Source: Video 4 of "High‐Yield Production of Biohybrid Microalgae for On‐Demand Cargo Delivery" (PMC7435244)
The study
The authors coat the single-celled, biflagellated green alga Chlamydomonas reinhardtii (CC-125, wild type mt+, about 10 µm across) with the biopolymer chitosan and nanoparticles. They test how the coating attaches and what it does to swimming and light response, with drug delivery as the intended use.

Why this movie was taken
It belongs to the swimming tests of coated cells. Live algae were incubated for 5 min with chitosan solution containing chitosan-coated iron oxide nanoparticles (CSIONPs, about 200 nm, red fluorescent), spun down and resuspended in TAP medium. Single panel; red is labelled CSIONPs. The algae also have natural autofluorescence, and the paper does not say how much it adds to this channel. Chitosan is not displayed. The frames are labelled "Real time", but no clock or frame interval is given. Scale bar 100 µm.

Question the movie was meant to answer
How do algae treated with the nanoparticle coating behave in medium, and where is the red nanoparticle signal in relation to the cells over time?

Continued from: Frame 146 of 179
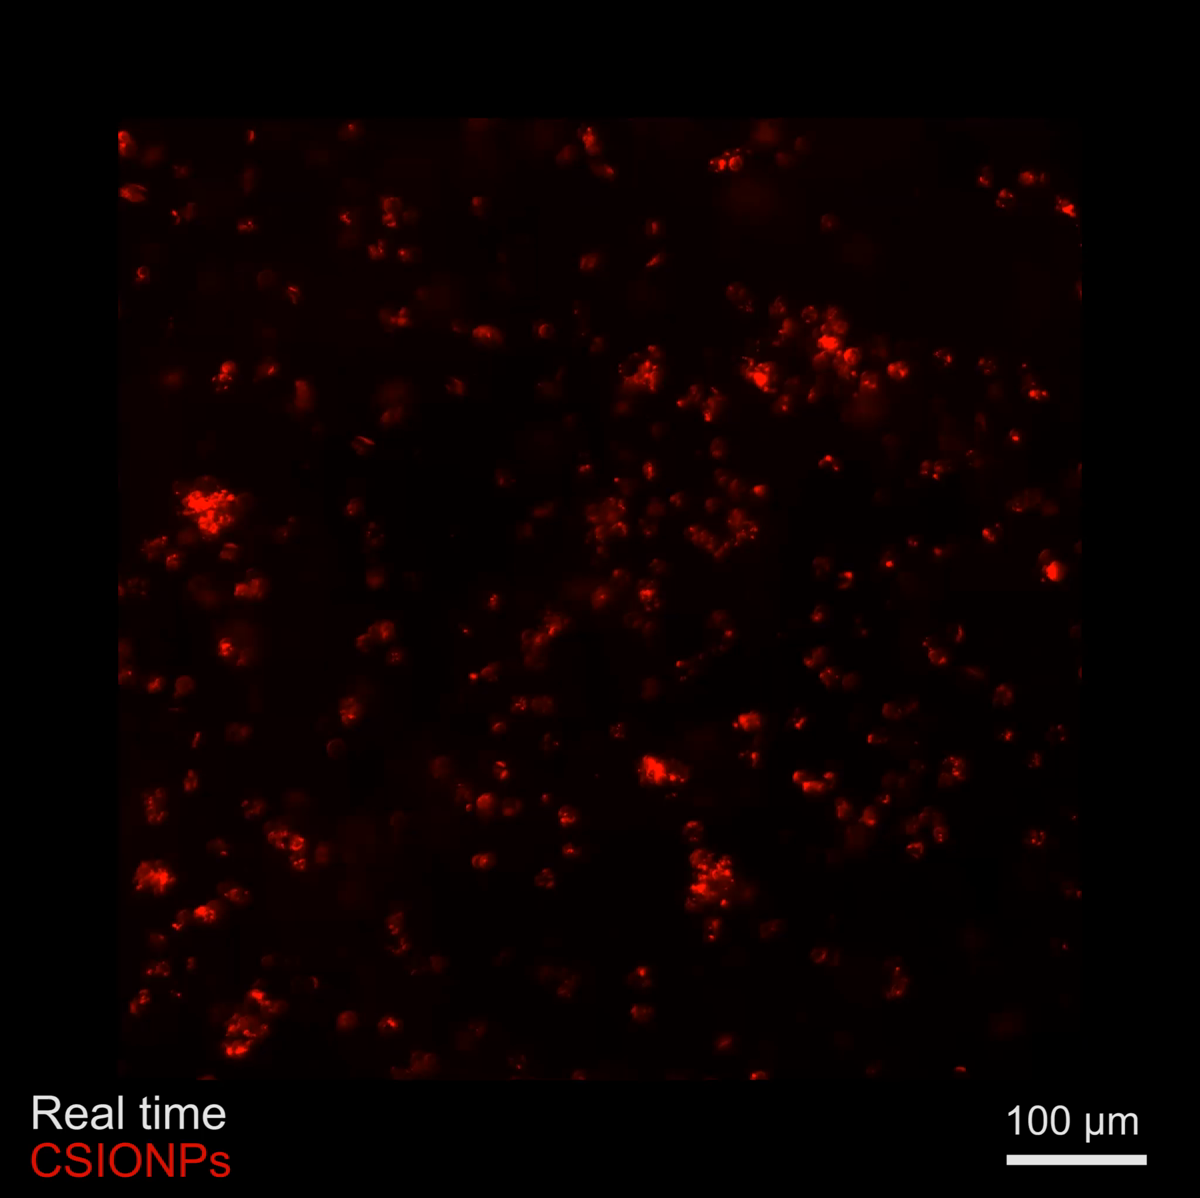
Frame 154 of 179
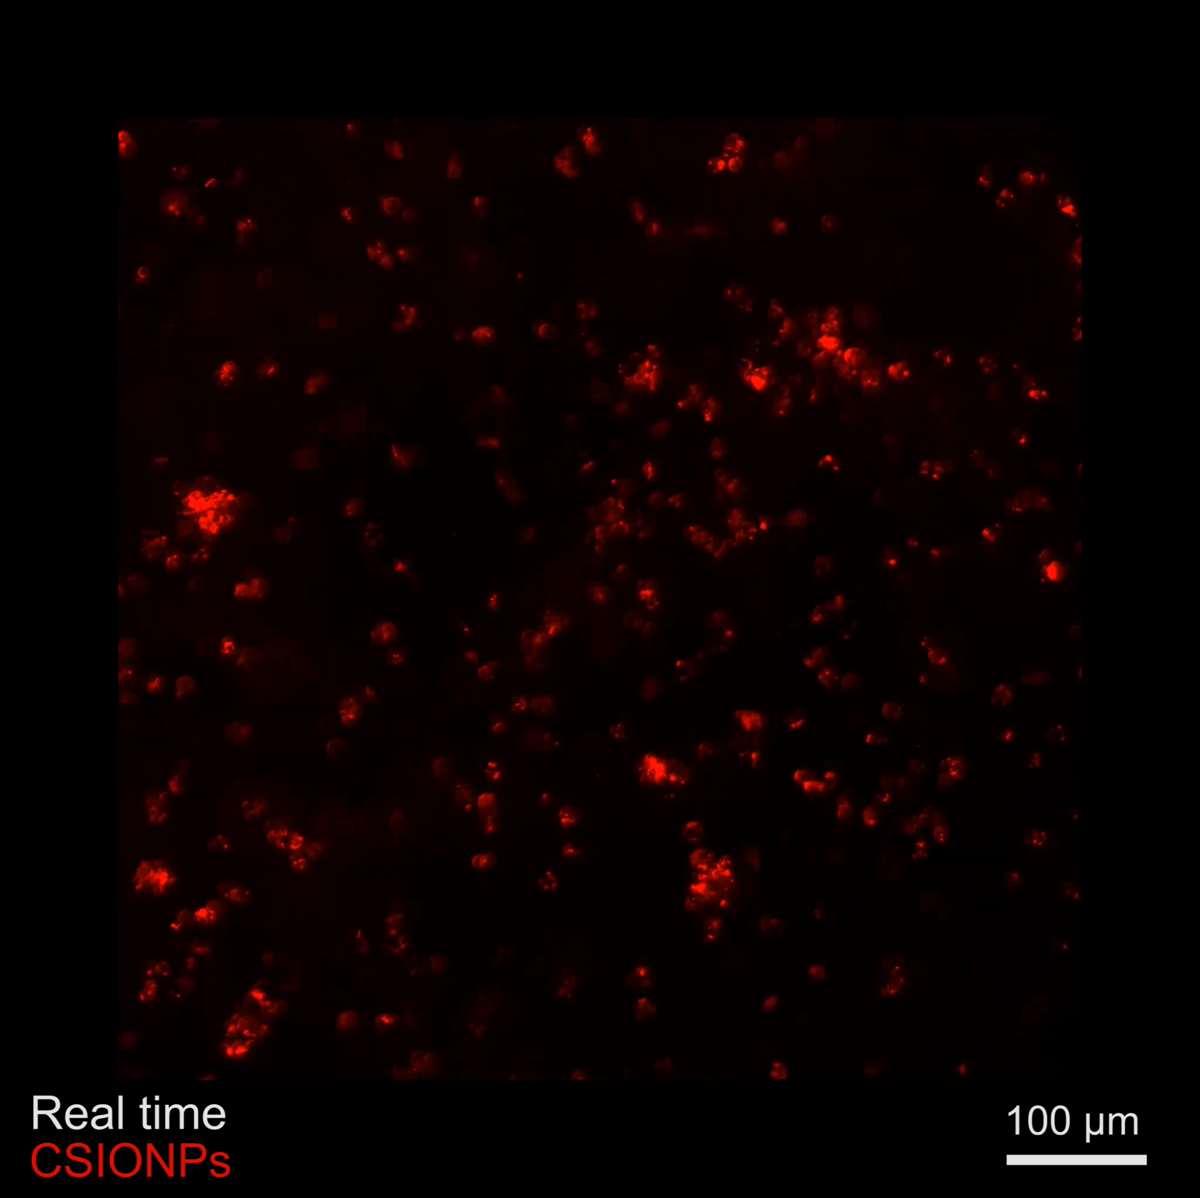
Treated algae approach the same aggregate more than once. The bright swimmer that crossed the V-shaped central group earlier, and had since lingered just outside it, now turns back and travels about 25 µm to the group's edge, ending as a compact bright spot. It stays bright on arrival, so it may lie near the group's own depth, where chitosan could bridge the walls, but contact cannot be established in a flat view and adhesion needs the cell to stay. A fainter, blurred cell appears beside the group during the interval and moves away from it. The group keeps its shape.

Elsewhere, a cell swims about 34 µm along a nearly straight path in fairly even steps, as sustained flagellar beating would produce. A streaked cell covers about 39 µm while fading, probably swimming in depth. Another approaches a stationary neighbour over about 20 µm but slows before reaching it, perhaps turning in depth or beating less strongly. No detached CSIONP trail is visible, and the large clusters remain fixed.

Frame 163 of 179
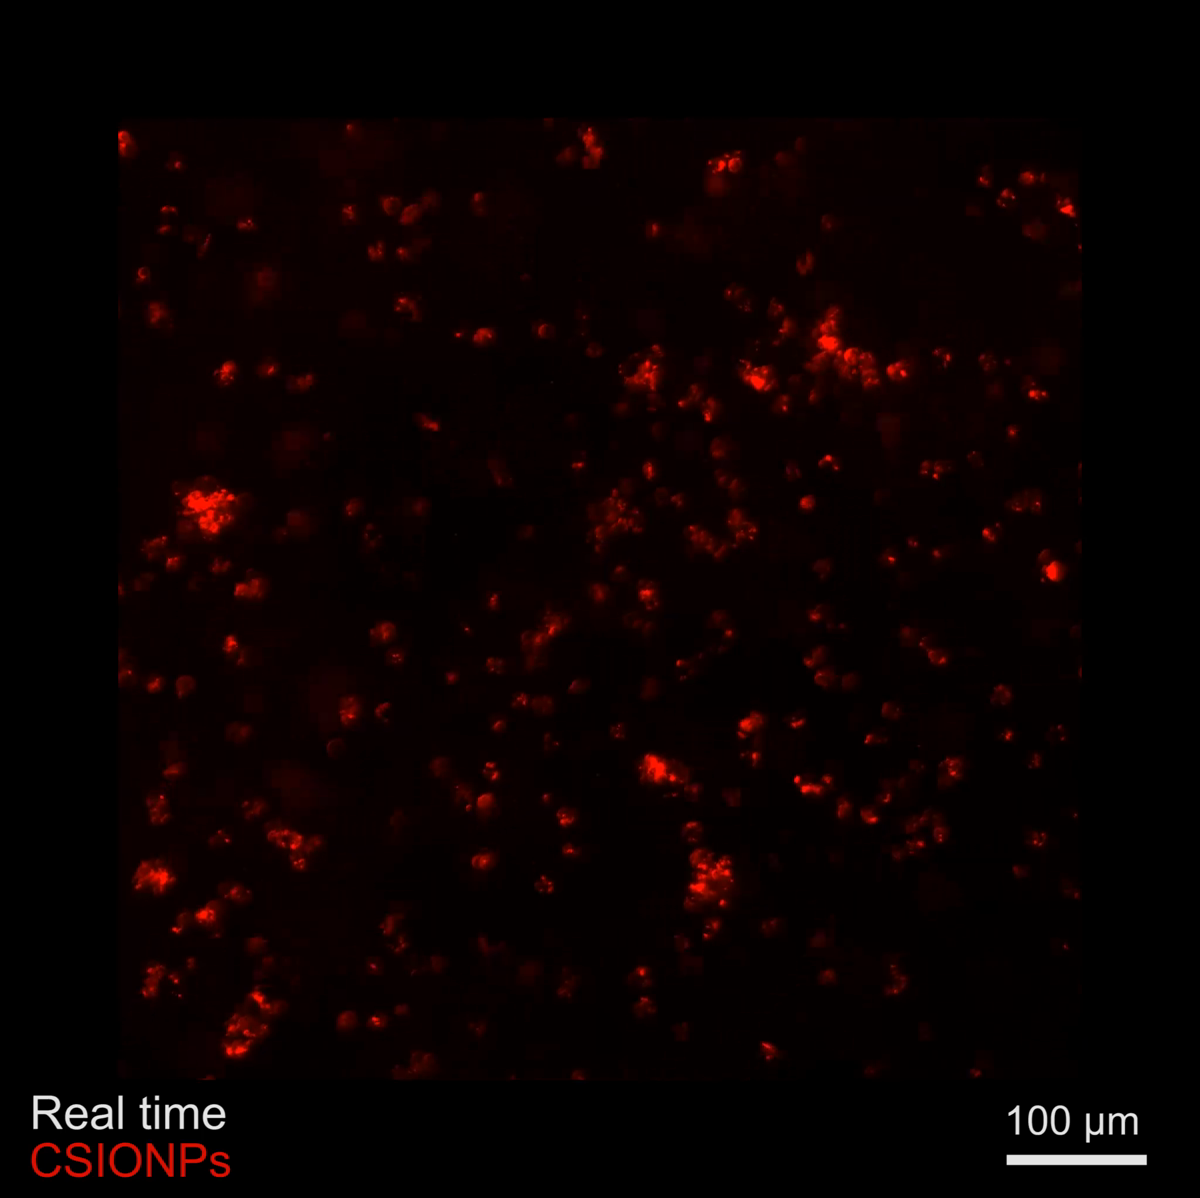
Treated algae sustain flagellar propulsion. One swimmer covers about 45 µm through open medium in fairly even steps, its bright streak lying along its path and tilting as the route bends gently near the end. No detached CSIONP trail is visible, again fitting firm attachment; other loaded cells have already been followed for about 150 µm in longer runs. Nearby, a spotted cell and a streaked one move toward each other, but only one dim, smooth body can be followed to the end. They may have overlapped or swum out of focus, so fusion or bridging cannot be inferred.

The bright arrival at the V-shaped group's edge was not seen to be captured. It holds there for a moment, then spreads into a diffuse glow and fades, probably swimming out of focus. The fainter cell beside it does the reverse: it sharpens steadily into a compact bright body roughly 35 µm beyond the group, where it almost stops.

A small, bright aggregate rearranges progressively into a row with little net shift, fitting rotation by mismatched thrust. The largest clusters remain fixed.

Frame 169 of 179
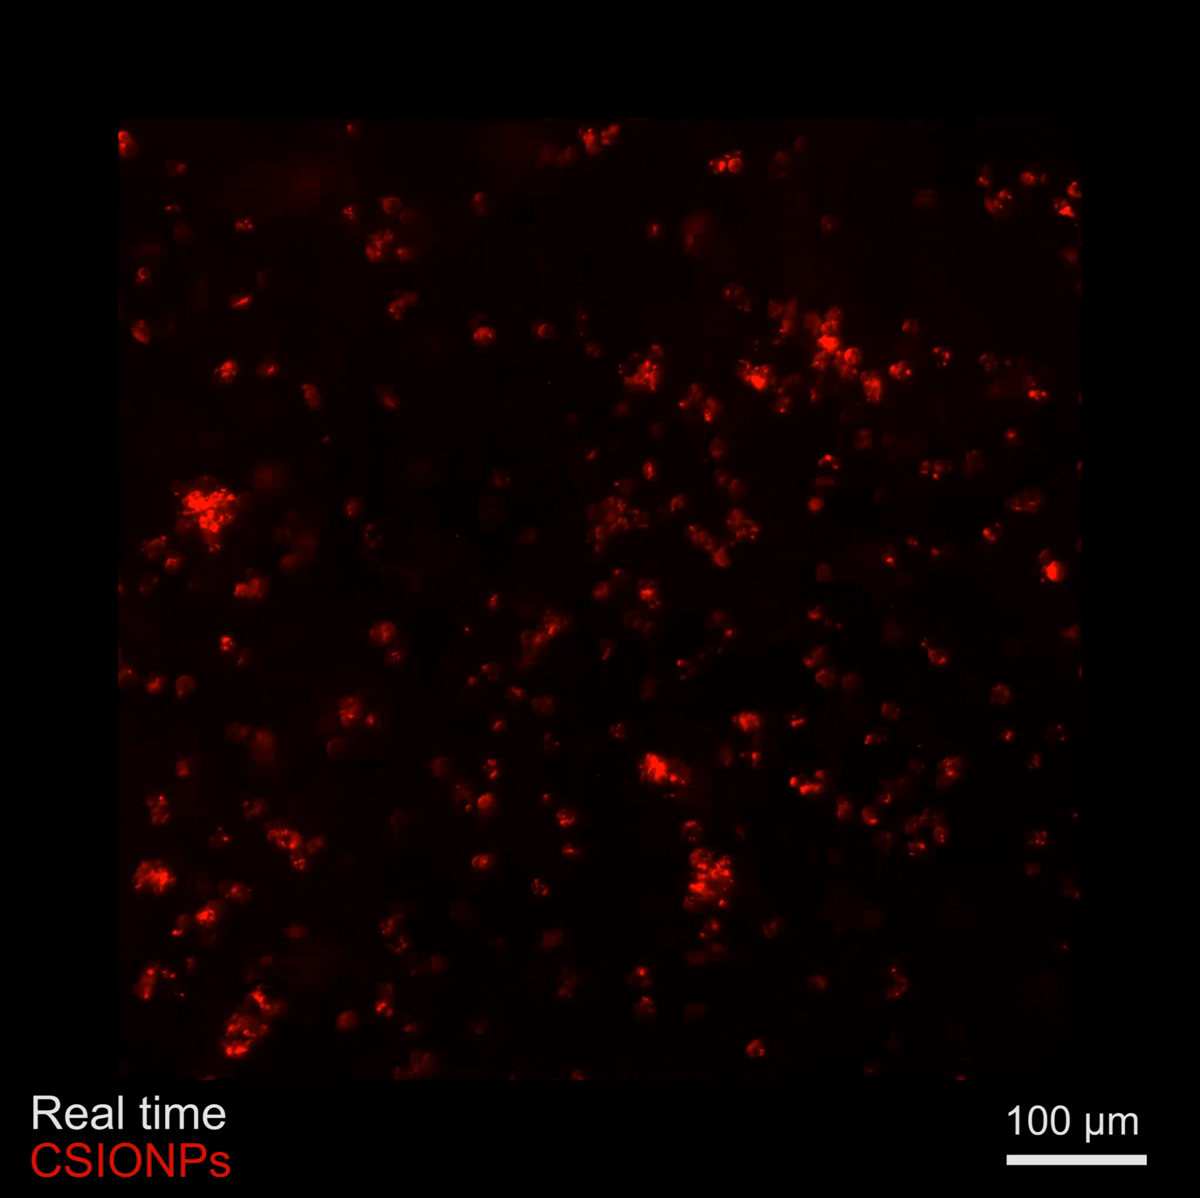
Treated algae show straight swimming, steering and rotation without much travel side by side here. One cell advances about 33 µm through open medium in fairly even steps with its signal drawn out along the path, as sustained flagellar beating would produce. Another bends through roughly a right angle over about 23 µm while its spotted body becomes smoother. Unequal flagellar beating could steer it, with rotation hiding the particles. A doublet turns progressively by about a right angle while shifting only about 13 µm, so its two signals probably belong to joined cells whose mismatched thrusts produce torque.

A bright cell slides about 24 µm along the margin of a large fixed cluster, over or past a stationary spotted cell at its edge, and keeps going. Neither the cluster nor the spotted cell is dragged along, so if the walls touched, chitosan did not hold them. A second cell at the underside of another bright cluster fades to a glow there, probably passing out of focus. A diffuse glow sharpens into a streak over about 22 µm as another cell enters focus. No detached CSIONP trail is visible, and the large clusters hold position.

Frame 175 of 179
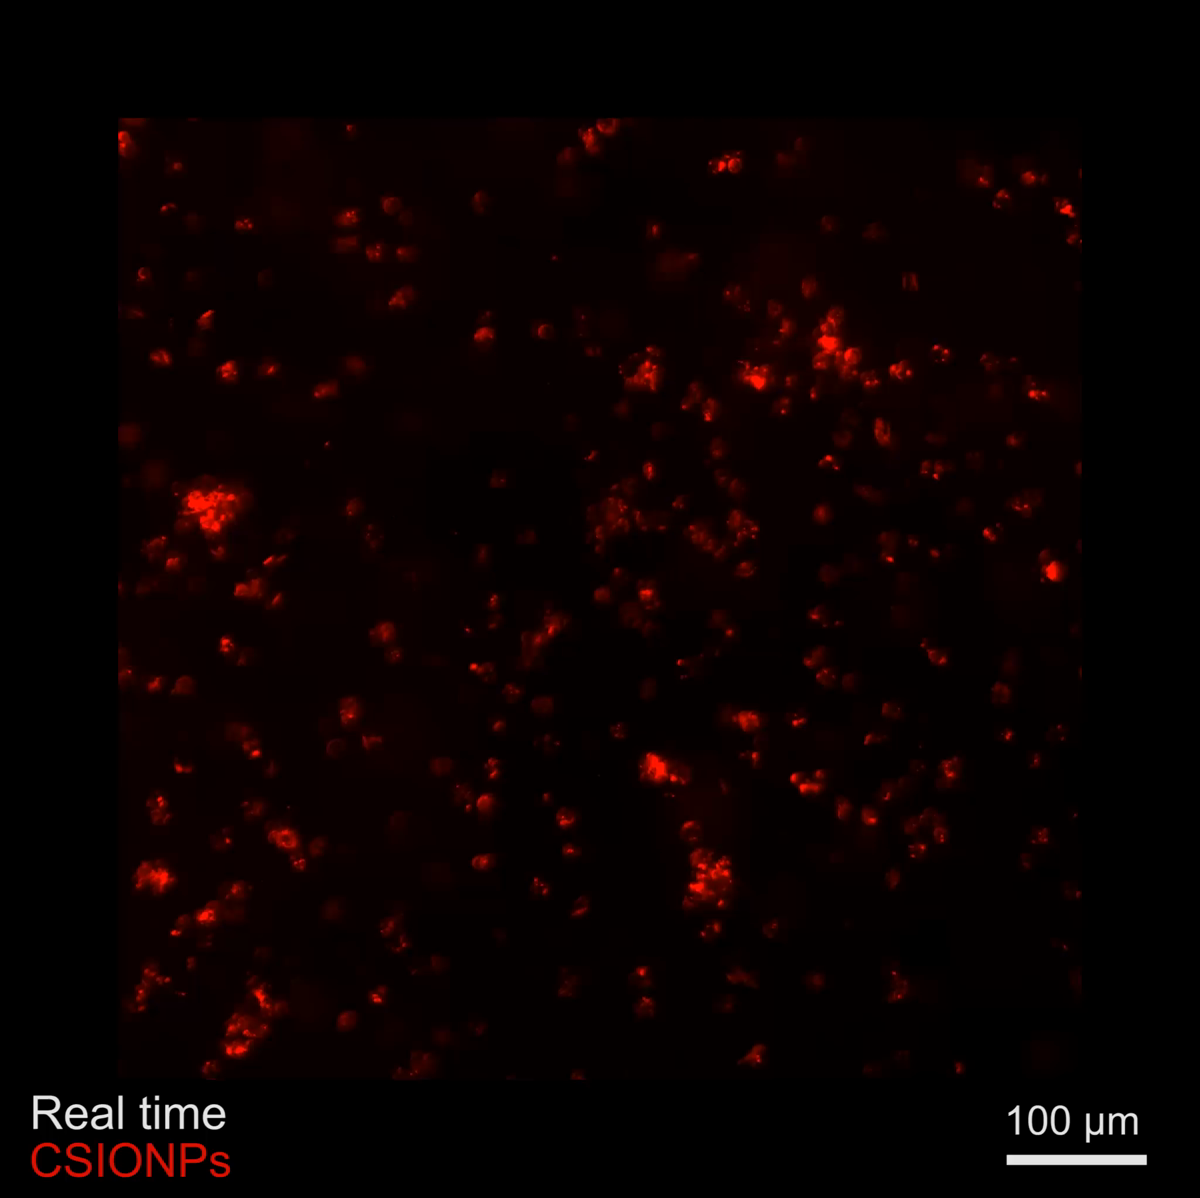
Treated algae are still swimming near the end of the clip, and close neighbours continue to part. From a small group, one cell moves steadily about 20 µm away and blurs, leaving a stationary spotted body behind. The bright cell that had slid along the margin of a large fixed cluster now swims clear of it as paired streaks and ends about 30 µm off as an arc, while the stationary spotted cell it overlapped stays at the cluster's edge, unmoved. It can be followed without a break, so it was a passer-by and not captured, whether it brushed the cluster or swam at another depth.

In open medium, a streaked cell covers about 30 µm along a nearly straight path, its signal becoming paired streaks. A neighbour travels about 23 µm on a different heading while its smooth cap turns into spots, as rotation of a patchy load would produce. Two other cells close from about 55 to 28 µm apart, mostly through the faster one, without meeting. No detached CSIONP trail is visible, and the large clusters hold position.

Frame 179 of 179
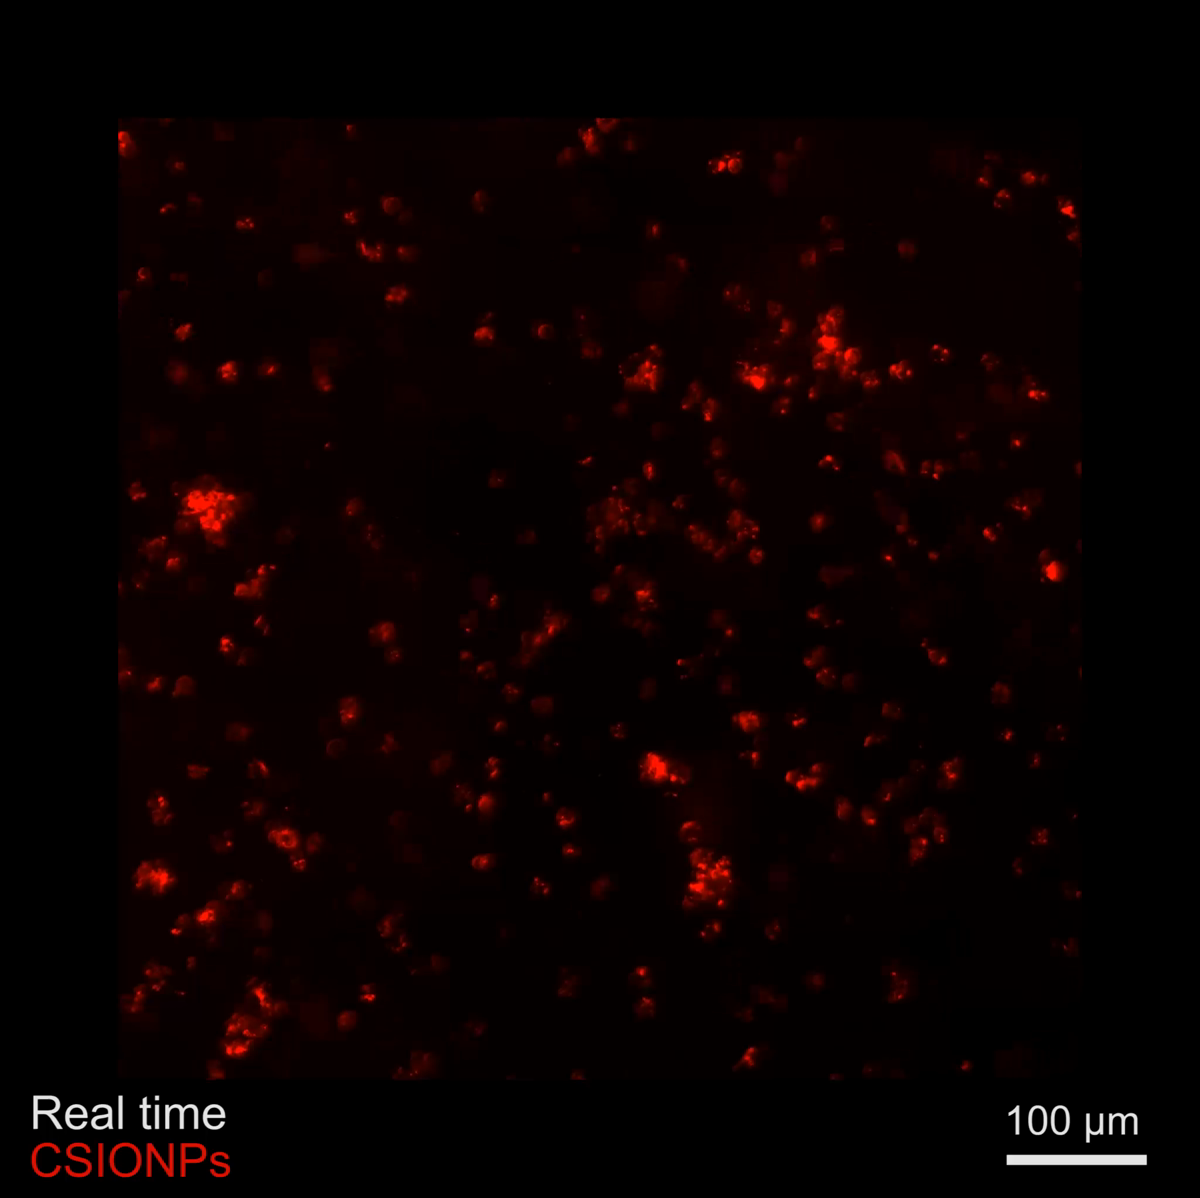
Treated algae are still swimming, turning and meeting neighbours as the clip ends. One cell draws steadily about 20 µm away beside a small group, while a paired-streak cell closes about 10 µm on the same group in shrinking steps and finishes against it. Slowing at the edge would fit contact, perhaps with chitosan bridging, but the clip ends too soon to show capture.

Nearby, a streaked cell covers about 19 µm and becomes more compact, while a spotted one moves about 16 µm on a diverging path and blurs to a smooth glow. A diffuse body does the reverse, resolving into spots over about 20 µm, so depth and rotation still probably govern which particles are visible.

The large clusters and the isolated point never visibly shifted. Overall, most CSIONP signal stays with cells, with no detached trail seen, and many loaded cells swim. Chlorophyll's contribution, and any loss of speed relative to uncoated algae, remain unresolved.

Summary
*Chlamydomonas* swims by beating two flagella. Chitosan, a polycation, probably binds its negatively charged wall and holds CSIONPs there. From frame 62, many cell-sized bodies carry bright, patchy spots, and others form clusters tens of micrometres across, probably bridged by chitosan.

Between frames 62 and 179, scattered cells swam on diverging paths beside fixed clusters, which rules out bulk flow as the main cause. Several could be followed for about 150 µm (for example frames 86–117 and 143–179), many on wavy or bending paths, and some turned sharply in open medium (frames 117, 122 and 146). Spots travelled with the cells and left no visible trail. Their appearance and loss along a path fitted rotation and focus changes.

Swimming did not always mean travel. One cell circled a spot on a ring about 20 µm across through most of the clip, one patchy cell turned in place before moving off (frames 62–106), and some small groups reoriented nearly in place (frames 80–89 and 163). Close pairs often separated (frames 74, 106 and 146). The large clusters and most in-focus single cells stayed put.

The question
The movie answers partly. Many treated cells swim, steer and move in depth (frames 68–179), while most of the objects that stay in focus, single cells and clusters alike, do not travel. Most CSIONP signal is cell-associated and patchy (frame 62), and it moves with swimmers without visible shedding (frames 74, 95 and 163). Two isolated points show that not all signal is clearly cell-borne: one never moved, and the other was displaced about 15 µm and vanished as a cell passed (frames 86–94).

The movie cannot separate particles from chlorophyll in the smoother glow, or surface particles from internal ones. It prints no frame interval. If it plays at the usual 30 frames per second, the tracked swimmers move at roughly 100 µm/s, within the ordinary range, and the cell turning in place rolls about 1.3 times a second, close to the 1–2 Hz known for this alga (PMC7617974). No bare cells are in view, so any cost of the coating is unknown. Slight or long-term particle loss cannot be excluded.

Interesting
1. Some motile cells go round and round without leaving: the circling cell took about 25 frames per turn, and the cell turning in place about 22 (frames 62–98). A flagellum stuck to the glass, one impaired flagellum, or trapping near the surface could each do this. The behaviour is clear, its cause is not; chitosan on a flagellum is one guess. A companion movie of bare cells centrifuged twice also shows looping paths, so coating is not required. High-speed imaging of the flagella, with and without non-stick glass, would separate these. The same caution applies to small groups that turn in place, where mismatched thrust of joined cells is likely but a tether could look similar.

2. Swimmers often meet neighbours or clusters, yet no lasting capture was seen. One cell crossed the V-shaped group, lingered outside, returned to its edge and faded from view (frames 125–160); another slid along a cluster and swam clear (frames 161–176). Three cells met in open medium and parted (frames 131–146). Clusters may therefore form mainly during incubation or pelleting, when walls are still being coated. Bare cells spun twice, in a sparser companion movie, show no clusters this large, so spinning alone is probably not enough; but another companion movie of coated cells also lacks them, so coating alone does not always make them. Confidence is low because depth is unresolved. Three-dimensional tracking and a chitosan dose series, with and without spinning, would help.

3. Motile and stationary single cells coexist throughout. Companion movies of bare cells also contain many that do not travel, while in a bright-field movie of coated cells most are moving. The stationary share therefore varies between preparations and cannot be read as the effect of the coating. Glass adhesion, flagellar impairment or culture state could explain it. Comparing bare, chitosan-only and fully coated cells from one culture, with flagellar imaging and particle load per cell, would separate these.

